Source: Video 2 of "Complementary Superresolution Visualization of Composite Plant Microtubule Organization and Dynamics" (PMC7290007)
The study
The authors use several superresolution light microscopy methods to examine how the microtubule-crosslinking protein MAP65-2 is arranged and behaves over time in the cortical microtubule bundles of living Arabidopsis thaliana hypocotyl epidermal cells.

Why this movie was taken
It is the full-frame 2D structured illumination microscopy (SIM) recording from which close-ups and kymographs of MAP65-2 were made. The seedling (3-4 days old, Col-0 background, no drug or other treatment described) stably expresses eGFP-MAP65-2 from the native MAP65-2 promoter. Green is eGFP-MAP65-2, which marks the places where MAP65-2 decorates cortical microtubules; tubulin itself is not labelled. Single panel, single channel, 63x/1.40 NA oil objective. The clock printed at top left is in seconds and runs from 0.0 to 1265.2 s (about 21 min) over 300 frames, so about 4.2 s per frame. No scale bar is visible in the first and last frames.

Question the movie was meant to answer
How does the MAP65-2 signal along cortical microtubules behave over time, in individual bundles and in more complex ones?

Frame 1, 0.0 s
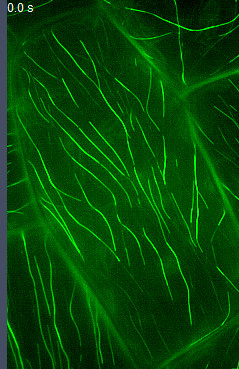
The epidermal cells of this hypocotyl line the inside of their plasma membrane with cortical microtubules, whose arrangement guides cellulose deposition and so the direction of growth. Microtubules in this array grow and shrink at their ends, and those that meet at shallow angles often zip together. From other work, MAP65 proteins work as dimers that crosslink neighbouring, mainly antiparallel microtubules, while exchanging rapidly with a soluble pool. eGFP-MAP65-2 therefore reports mostly where microtubules overlap. Single microtubules may carry too little of it to show, so a gap in signal need not be a gap in the polymer. The movie tests whether these decorated stretches persist, lengthen, shorten or rearrange as the underlying microtubules turn over.

At the start, the central cell holds a well-spaced, largely co-aligned array of long, gently curved bundles. Some join at shallow angles, as expected of zippering, and one branch diverges from a long bundle near the cell's flank. MAP65-2 decoration is uneven: strong segments give way to faint ones or breaks, probably reflecting differences in overlap or microtubule number. Neighbouring cells orient their arrays differently, so each cell seems to organise its own. The hazy signal along cell borders and between bundles probably includes soluble MAP65-2 and out-of-focus cortex. One frame cannot show which ends are moving.

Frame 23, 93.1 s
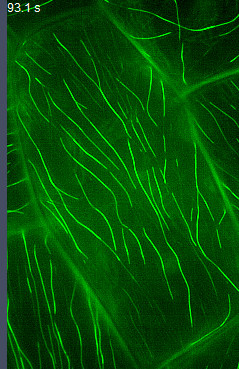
The central cell keeps the layout of its array while MAP65-2 decoration along individual tracks is lost and rebuilt within tens of seconds. On the wavy bundle in mid-cell, the decorated stretch breaks beside a side branch by about 30 s. The gap widens, then closes along almost the same path by 93 s. The bundle to its left also breaks and becomes continuous again. Probably one microtubule shrank, removing the overlap, and another regrew along a surviving, faintly decorated partner. MAP65-2 unbinding and rebinding on intact polymer could also contribute.

Elsewhere the net change lasts through this interval. Two segments in the upper part of the cell become one long bundle as the gap between them fills, and a long bundle near the right flank links to a segment beyond its former end. The short strand beside that bundle loses decoration from its upper end, consistent with shortening. The moving edges suggest microtubule growth and shrinkage, but without labelled tubulin they show directly only where MAP65-2 is bound.

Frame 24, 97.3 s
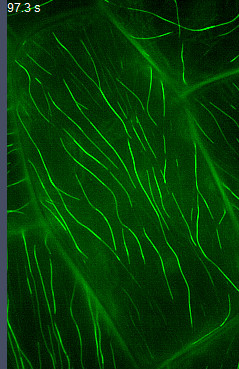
The array is essentially unchanged over this single 4 s step, and the bundles hold their positions and shallow-angle junctions. The wavy mid-cell bundle stays continuous where its gap had closed, so the restored MAP65-2 decoration lasts at least into the next frame.

The visible differences are small and lie at the ends of decorated stretches. Near the left flank, the short strand running beside a longer bundle loses a little decoration at its lower tip, while the side branch on the neighbouring bundle reaches slightly farther. This would fit one overlap shortening as another lengthens, each probably following a microtubule end. In other plant cells, cortical microtubules typically grow a few micrometres per minute, so only a fraction of a micrometre would be expected in 4 s. These shifts are too slight to establish a trend from one step, and altered MAP65-2 binding near the tips could look the same.

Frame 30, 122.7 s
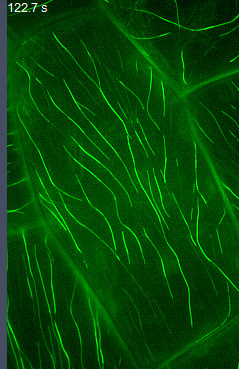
Decorated stretches are now changing at both ends while the bundles keep their paths, so the array is being remodelled by local gain and loss of overlap. In mid-cell, MAP65-2 fills the short gap between a bundle and the segment ahead of it by about 110 s, making one continuous track, while that track's upper end steadily recedes. The short strand in the cell's upper left shifts similarly, losing its upper end and gaining slightly below.

This resembles the treadmilling described for cortical microtubules in other work, in which plus ends grow on balance as minus ends slowly shorten. MAP65-2 unbinding at the trailing end could look the same, and polarity is not labelled.

Other ends move singly: the restored wavy bundle stays continuous but loses its upper tip, and its neighbour loses its lower one. A branch near the right flank shortens, whereas one in the upper cell lengthens. The left-flank branch creeps farther out, supporting the slight extension noted earlier.

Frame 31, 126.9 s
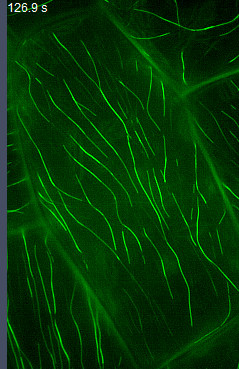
The cortical array holds its layout over this 4 s step, and MAP65-2 decoration changes only at a few ends. The clearest change is near the left flank, where the straight strand joined by a shorter, converging strand loses a little decoration from its upper end while its lower end stays put. That fits slow shortening of one microtubule, which would shrink the overlap, although MAP65-2 could also be leaving intact polymer. The junction with the converging strand persists, so the loss is confined to the free end.

On the wavy mid-cell bundle, decoration thins just short of the lower tip, leaving a faint stretch before a weak remnant. An overlap may be starting to disappear there, but one frame cannot separate this from flicker. The branch in the upper cell reaches very slightly farther, consistent with its earlier lengthening. Most other tips barely move, so this step adds no new evidence for treadmilling.

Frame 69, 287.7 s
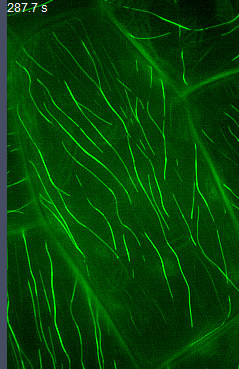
Over about 160 s the cell keeps its array's orientation while replacing much of the MAP65-2-decorated overlap. The thinning near the wavy bundle's lower tip opens into a short gap but refills by about 165 s. A separate break then opens just past the bend by about 190 s and cuts off a lower piece. That piece loses decoration from its upper end, while a new stretch appears beyond the bend at about 216 s and lengthens down the same path. A second loss and rebuild on this bundle strengthens the idea that a surviving microtubule guides regrowth, though it is not directly visible.

In the upper right of the cell, a curved strand extends into the straight bundle at a shallow angle by about 207 s, then opens a gap farther back. The straight track's own gap later fills, consistent with microtubules joining an existing bundle.

Growth reverses elsewhere. The left-flank branch shortens after 207 s, whereas the upper-cell branch lengthens until about 230 s, then stalls. The right-flank branch now extends as decoration breaks on the bundle beside it. A gap also opens inside the wavy bundle's left neighbour; microtubule shrinkage, severing or MAP65-2 unbinding could each explain it.

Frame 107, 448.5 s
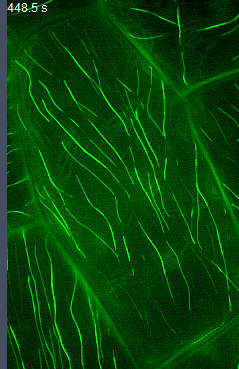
The array keeps its orientation as some overlaps lengthen and others are lost, so bundle continuity depends on ongoing assembly. The gap in the wavy bundle's left neighbour closes: a short upper remnant lengthens downward, mainly after 368 s, while its upper end stays put, favouring directional microtubule growth over uniform MAP65-2 rebinding. The wavy bundle breaks just past its bend again by about 343 s. The cut-off lower piece briefly advances at its lower tip but loses its upper end until only a remnant is left by about 427 s, and by 448 s the upper part has drawn back past the bend too. A repeated break at one site suggests a weak or unstable overlap there.

A long strand in the cell's upper left fragments by 368 s as its lower tip advances, as in treadmilling, though internal breaks require severing or MAP65-2 loss. The upper-cell branch shortens abruptly after 423 s, resembling catastrophe.

In the neighbouring cell above, an arched bundle breaks by about 400 s some way beyond the strand that crosses it. The edge facing the crossing then retreats toward it, arriving by about 430 s. Katanin severs microtubules at crossovers in other Arabidopsis work (PMC10095862), but loss that starts away from the crossing argues against a cut there and fits depolymerisation or MAP65-2 unbinding better.

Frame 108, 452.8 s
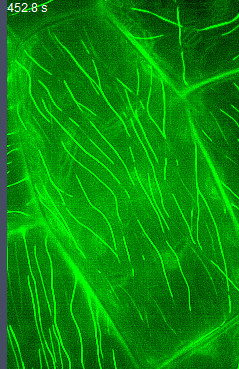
The array does not visibly reorganise over this 4 s step. Bundles in the central cell and its neighbours keep their paths, shallow-angle junctions and, within a small margin, their ends. Signal rises at once along bundles, between them and at the borders of every cell, which points to a change in illumination, focus, reconstruction or display scaling rather than a surge of MAP65-2. A real shift from the soluble pool onto microtubules should brighten bundles while dimming the haze, yet here the haze rises too and bundles stand out less.

Near the left flank, the short break between the branched bundle and the long strand below it looks nearly bridged, as does the break below the bundle to its right. In both, however, decoration is no stronger relative to the haze than one frame earlier, while the saturated bundles on either side make the breaks look shallower. No new overlap has therefore formed there, and the frame gives no support for weakly decorated polymer spanning them.

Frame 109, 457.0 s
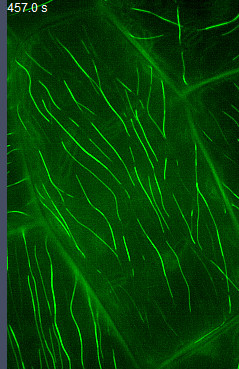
Bundles keep their paths, and the return of every bundle, cell border and patch of haze to a dimmer level shows that the previous rise was a one-frame imaging change, not a surge of MAP65-2.

Beneath that change, a few free ends have really moved. The lower arm of the branched left-flank bundle loses its tip, so the break between it and the strand below is now wider than before the bright frame. Decoration beside the break was strong in both preceding frames, so its disappearance is not explained by the dimming. The start of rapid microtubule shrinkage would fit, although MAP65-2 could be unbinding from intact polymer. The wavy bundle's lower tip, already drawing back past the bend, also loses a little more.

In the neighbouring cell above, the crossing strand loses a sliver from the upper edge of a break below the crossover that was already open in the two preceding frames. The arched bundle's gap beside the crossover stayed open even in the brighter frame, which favours substantial MAP65-2 loss there, with or without loss of the polymer.

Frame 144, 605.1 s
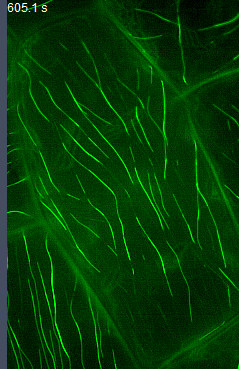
Overlaps are being added and lost across an array whose orientation barely changes, so which tracks are continuous keeps shifting. The wavy bundle lengthens again, but it does not rebuild the stretch lost beyond its bend. It grows straight on and by about 570 s joins the segment that had been its side branch, so overlap is rerouted onto another existing track. Its upper neighbour also lengthens and by about 546 s meets the strand ahead, but after 554 s it loses that stretch while its upper end recedes. Rapid loss after slow extension fits catastrophe, though fast MAP65-2 unbinding remains possible.

In the upper cell, the branch regrows to slightly beyond its earlier length, and by about 533 s its parent strand links to the long bundle below. The wavy bundle's left neighbour reopens its gap, showing that the repair was temporary.

The left-flank bundle's lower arm shrinks steadily up to its branch by about 478 s, and the branch then separates and persists as an isolated segment. In other Arabidopsis work, katanin releases branched microtubules (PMC8211667), but here the shrinking arm makes depolymerisation at the base at least as likely. Late in the interval, the right-flank bundle breaks near a crossing strand, a possible severing site.

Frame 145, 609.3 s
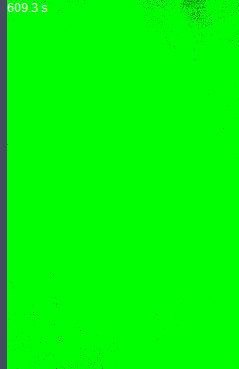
This frame says nothing about MAP65-2 or the array, because the signal is saturated across almost every cell, hiding bundles, borders and haze alike. The cells cannot plausibly have made this change. New eGFP-MAP65-2 would take far longer than 4 s to be made and mature, and release from microtubules would redistribute existing protein rather than flood every cell at once. An illumination, reconstruction or display-scaling fault is much more likely, far stronger than the one-frame brightening at 452.8 s. The few unsaturated specks lie mostly in neighbouring cells and trace no bundles.

The microtubules probably kept growing and shrinking normally. At typical cortical rates, their ends would move only a fraction of a micrometre in this time, so the array should still be close to its 605.1 s layout. Whether the new break near the right-flank crossing persists, widens or refills cannot be judged here.

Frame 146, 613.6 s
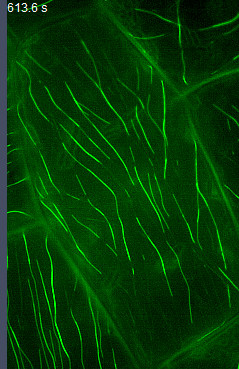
The cell's cortical array is intact one frame after the saturation, which confirms that the flood of signal was an imaging fault and not a response of MAP65-2 or the microtubules. Sharp bundles, borders and haze are all back in the central cell and its neighbours, and each cell keeps its own orientation, with the lower-left neighbour's bundles still running more steeply than the central array. MAP65 proteins exchange within seconds in other plant work, but exchange alone could not saturate every cell and then restore this pattern in one step. The return of clear decoration also gives no sign of lasting bleaching or microtubule loss.

Near the right flank, a break still appears open where the bundle meets the crossing strand, with a short decorated segment beyond it. The loss there therefore seems to have outlasted the unreadable frame, but severing and MAP65-2 unbinding remain equally possible. No growth or shrinkage can be measured across this step.

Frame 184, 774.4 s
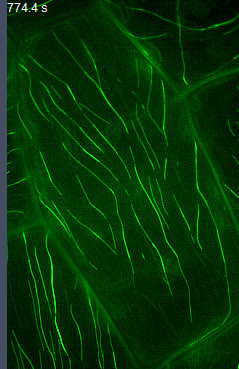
The cell is extending overlaps along existing tracks, so several gaps near possible severing sites have filled. The right-flank bundle reaches the crossing strand by 639 s and, after some flicker, becomes continuous past it by about 690 s. Decoration then carries on around the corner along the end wall, while the crossing strand fades by about 724 s. In the cell above, the arched bundle becomes continuous across its crossover by about 715 s, and the crossing strand's own gap, reopened at about 613 s, closes by the end. Losses near these crossings were therefore repairable, through regrowth along surviving microtubules or MAP65-2 rebinding.

In mid-cell, the bundle just above the wavy bundle advances steadily at its lower end, nearly reaching the segment ahead. Such sustained, directional extension favours microtubule growth along an aligned path. The wavy bundle's left neighbour closes its upper gap by 639 s, reopens it and refills it by the end, but from about 720 s it loses decoration below and a new gap opens near its lower bend. The two sites change independently, so each probably has its own unstable microtubule.

Losses continue elsewhere: the long left-flank strand breaks by about 639 s, its isolated branch segment disappears, and a right-flank branch later separates from its parent. Depolymerisation, severing or MAP65-2 unbinding could explain these.

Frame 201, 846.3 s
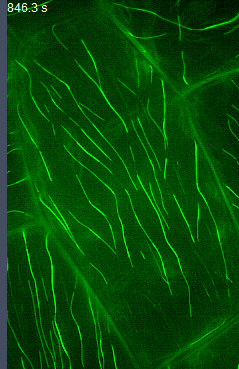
The cell keeps its array's orientation while overlaps are handed along existing tracks, with fragments moving as well as growing. The clearest case is the isolated segment below the branched left-flank bundle. It nearly joins the strand behind it at about 787 s, then its lower tip advances while its upper end recedes. This is the movie's best sign of treadmilling after detachment, although MAP65-2 binding and unbinding could imitate it.

In the lower-left neighbour, one strand extends steadily upward to the cell edge, favouring directed growth. The strand beside it loses its upper part mainly after 821 s, resembling rapid depolymerisation.

Higher on the left flank, a gap fills as the lower strand's tip retreats. The long upper-left strand splits early, and the gap widens. The right-flank bundle loses its connection around the corner after about 812 s, so that extension was temporary, while end-wall decoration persists. These losses are secure because the final image is brighter throughout.

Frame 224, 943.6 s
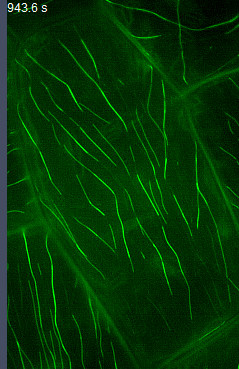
The cell keeps its array's orientation while loss and regrowth reroute overlaps within it. The wavy bundle's left neighbour sends out a branch near its lower bend from about 863 s, which creeps sideways and stalls. After 927 s the branch disappears with the adjoining stretch of bundle, leaving a short lower remnant; shared depolymerisation, severing or MAP65-2 unbinding could do this.

In the lower-left neighbour, the strand that had grown upward to the cell edge loses its upper part between about 897 and 910 s. Slow gain followed by sudden loss resembles catastrophe.

At the top of the cell, a hooked strand loses its upper end while its lower part links to a branch ahead, as in treadmilling into a bundle. The other branch later separates from their shared trunk.

Some disconnections prove reversible. The isolated left-flank segment rejoins the strand behind it. The right-flank branch regains its link to the trunk by about 867 s even as its free tip recedes, until about 890 s, so its two ends change in opposite directions. Meanwhile the long central track breaks by about 897 s, and its lower piece recedes.

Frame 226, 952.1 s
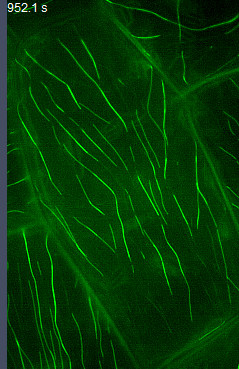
In the neighbouring cell above, the strand that crosses the arched bundle loses MAP65-2 from a short stretch below the crossover, splitting one track into two. A gap opens within one frame of about 4 s. Its upper edge then draws back slightly toward the crossover, while its lower edge stays put and the lower fragment remains attached to the same path near the cell border. In other work, a severed microtubule's new plus end often shrinks while its new minus end is more stable, so this asymmetry would fit severing. However, the gap lies some way below the crossover, and the same stretch was lost and rebuilt between about 613 and 770 s and again between about 833 and 893 s, with the lower fragment holding each time. An unstable microtubule that repeatedly grows back to a stable fragment and shrinks again explains this at least as well, and MAP65-2 unbinding from intact polymer remains possible.

The central cell keeps its array. The strand along its lower left flank loses a little from its lower tip, and decoration thins near the wavy bundle's lower end, leaving a faint remnant. Both may be early overlap loss, but neither establishes a trend yet.

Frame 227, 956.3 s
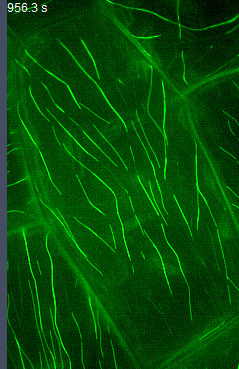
The array holds still over this 4 s step, apart from the newly split strand in the neighbouring cell above. There the gap persists and its upper edge draws back slightly farther toward the crossover, while the lower fragment keeps its end. Continued one-sided retreat supports directional depolymerisation, perhaps after severing, over flicker, but MAP65-2 leaving intact polymer remains possible. The whole field, including haze and borders, is slightly brighter, which suggests an imaging change and means the gap is not simply dimming.

In the central cell, the wavy bundle's thinned stretch near its lower end now looks more like a gap before the faint remnant. This would fit early overlap loss at a site that has lost and regained decoration before. In contrast, the strand along the lower left flank keeps its lower tip, so its small loss in the last step has not continued. Its converging partner may have lost a sliver at its upper end, too little to call shortening.

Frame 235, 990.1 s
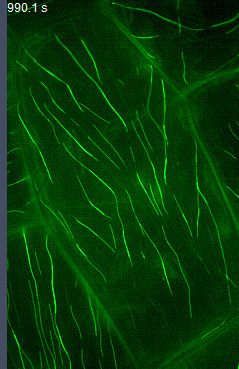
The cell keeps its array's orientation while rebuilding several gaps and opening others. My suggestion of early overlap loss on the wavy bundle needs correcting: its gap fills by about 973 s, though its lower tip then recedes slightly. Decoration also joins the broken segments of the track to its right, probably through microtubule regrowth along surviving partners or MAP65-2 rebinding.

On the lower left flank, a break opens by about 973 s where the two strands converge, while the lower tip advances steadily. Loss behind an advancing end resembles treadmilling, although severing or unbinding could also make the break. The short bundle left of the wavy bundle's bend also lengthens gradually downward, whereas the long strand higher on the left flank loses its lower end.

In the neighbouring cell above, the crossing strand's upper edge retreats almost to the crossover, while the lower fragment keeps its facing end. This sustained asymmetry strengthens the case for directional depolymerisation, but severing itself remains unproven.

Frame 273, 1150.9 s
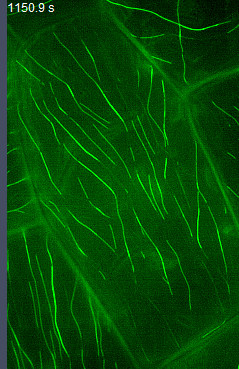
The cell keeps its array's orientation while adding overlap beside existing bundles. The short strand at its upper-left corner advances at its lower tip until about 1096 s, with its upper end nearly fixed, favouring one-sided microtubule growth. The long upper-left strand breaks by 1016 s, then reconnects by about 1071 s. Its lower tip continues beside an oblique neighbour, leaving a closely spaced parallel pair. Further in, a fragment joins the strand ahead, making a longer track.

The wavy bundle's left neighbour splits from about 1000 s as a gap spreads through its upper part, mostly refilling by 1151 s. Its lower piece extends sideways along the route of its former branch, meets the wavy bundle by about 1020 s and stays until about 1090 s before drawing back.

Repair is common. Two left-flank strands break by 1045 s and refill by the end. In the neighbouring cell above, the crossing strand's upper edge regrows steadily to meet the lower fragment by about 1090 s, which favours microtubule regrowth over general MAP65-2 rebinding.

Losses balance these gains. The lower-left-flank strand breaks by 1011 s, rejoins by 1096 s, then breaks again, stranding its tip as a fragment. The right-flank branch nears the end wall, then retracts after 1126 s. The track right of the wavy bundle reopens its repaired gap, while the next shortens at both ends, unlike treadmilling.

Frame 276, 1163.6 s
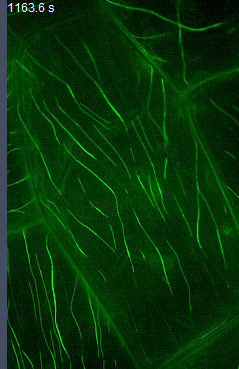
The cell keeps its array's orientation while neighbouring overlaps change in opposite directions. In the cell's upper left, the strand just inside a thick bundle bridges its break and advances slightly at its lower tip. Microtubule growth along the same track would explain both, and gains seen while the whole image dims are secure. The thick bundle beside it draws back slightly at its lower end, so each probably follows its own microtubule ends rather than a cell-wide change.

Left of the wavy bundle's bend, the gap in a short track widens after about 1155 s as the upper piece loses its lower end. Depolymerisation or MAP65-2 unbinding could do this.

Strands near the cell's upper-left corner fade and blur together, including the short one that had been advancing. A slight focus change probably contributes, so I would not call that shortening. The strand inside the thick bundle also seems to lose its upper end there, but for the same reason this is not firm evidence of treadmilling.

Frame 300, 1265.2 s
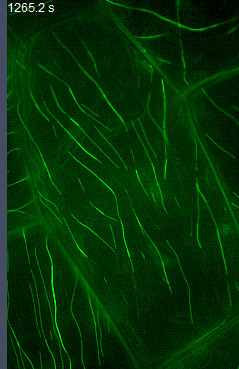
The cell ends the movie still exchanging overlaps within a persistent, aligned array. Left of the wavy bundle's bend, the lower piece of the short track draws back slightly, then from about 1197 s lengthens steadily until it nearly meets the bundle. It follows the route of its earlier sideways extension, suggesting a microtubule growing along a reused path. In the right-hand neighbour, a strand extends from a short remnant toward the border shared with this cell, also favouring directed growth.

A strongly decorated stretch appears by about 1231 s on the track beside the thick upper-left bundle and lengthens downward. An additional microtubule creating more overlap could explain this, as could local MAP65-2 accumulation. The thick bundle's lower tip advances too, reversing its slight retreat.

Losses offset these gains. The strand outside the thick bundle breaks by 1214 s and its detached tip dwindles. The shorter member of the parallel pair retreats by about 1222 s, then begins to regrow. The wavy bundle's upper end recedes as faint decoration extends below. On the right flank, decoration weakens on the straight bundle. Its branch is divided by a break, behind which the lower piece lengthens toward the end wall while the upper piece first recedes and then regrows. Bundle paths therefore outlast their individual overlaps.

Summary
Hypocotyl epidermal cells maintain aligned cortical microtubules whose ends grow and shrink. MAP65-2 probably crosslinks neighbouring microtubules where they overlap, so its signal reports a changing subset of the array. From 0.0 to 1265.2 s, the central cell kept its array's orientation and many bundle paths, while decorated stretches lengthened, broke, rejoined or disappeared within tens of seconds. The wavy mid-cell bundle lost and regained decoration by 93 s and broke again past its bend by about 190 and 343 s. After the last break it did not rebuild the lost stretch but grew straight on and joined its former side branch by about 570 s. Slow extension followed by rapid loss, as in the lower-left neighbour between 897 and 910 s, resembles catastrophe. A left-flank segment advanced at one end and receded at the other between 787 and 846 s, as in treadmilling. New branches and closely spaced strands also formed. The whole-field brightening at 452.8 s and saturation at 609.3 s were imaging changes, since the pattern returned one frame later each time.

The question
The movie answers this partly. It clearly shows that MAP65-2 decoration is dynamic along persistent paths. On individual bundles it extends or retreats mainly at ends, often slowly one way and faster the other, but also opens and closes internal gaps (0.0–93.1 s, 287.7–448.5 s). Within continuous bundles, sharp boundaries between strong and faint decoration also move like ends, which suggests changing overlap or microtubule number. In complex bundles, neighbouring or branching stretches change independently: one member can gain decoration as another loses it (1150.9–1163.6 s), and branches join or separate (457.0–605.1 s, 846.3–943.6 s). No cell-wide gain or loss was synchronised, imaging changes aside. Without labelled tubulin, the movie cannot show whether a moving edge is a microtubule end or MAP65-2 binding and unbinding, nor give microtubule number or polarity.

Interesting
First, the wavy bundle and its left neighbour repeatedly lost and rebuilt decoration along the same paths until the wavy bundle switched track. A stable microtubule may guide an unstable partner. The recurrence is clear, but the mechanism is a guess. Imaging tubulin and an EB1 plus-end marker alongside MAP65-2 would test it.

Second, in the cell above, the crossing strand repeatedly lost and regrew the same stretch below its crossover (gaps at about 613–770, 833–893 and 948–1083 s), its upper edge moving while the lower fragment held. Repeated growth and shrinkage up to a stable fragment explains this more simply than repeated severing. Confidence is high for the recurrence, low for the cause. Tubulin imaging in wild type and a katanin mutant would help.

Third, some breaks lasted. The left-flank strand, continuous at 0.0 s, broke below its branch by about 350 s and was still interrupted at 1265.2 s. The central track, joined from two pieces by about 68 s, broke again by about 897 s and remained so. This could mean slow net loss of overlap. Confidence is high for the breaks, low for the cause. Bundle contrast also declines late in the movie, but bleaching or focus drift alone would not spare the strong stretches beside each break. Replicates with a tubulin reference would separate these.

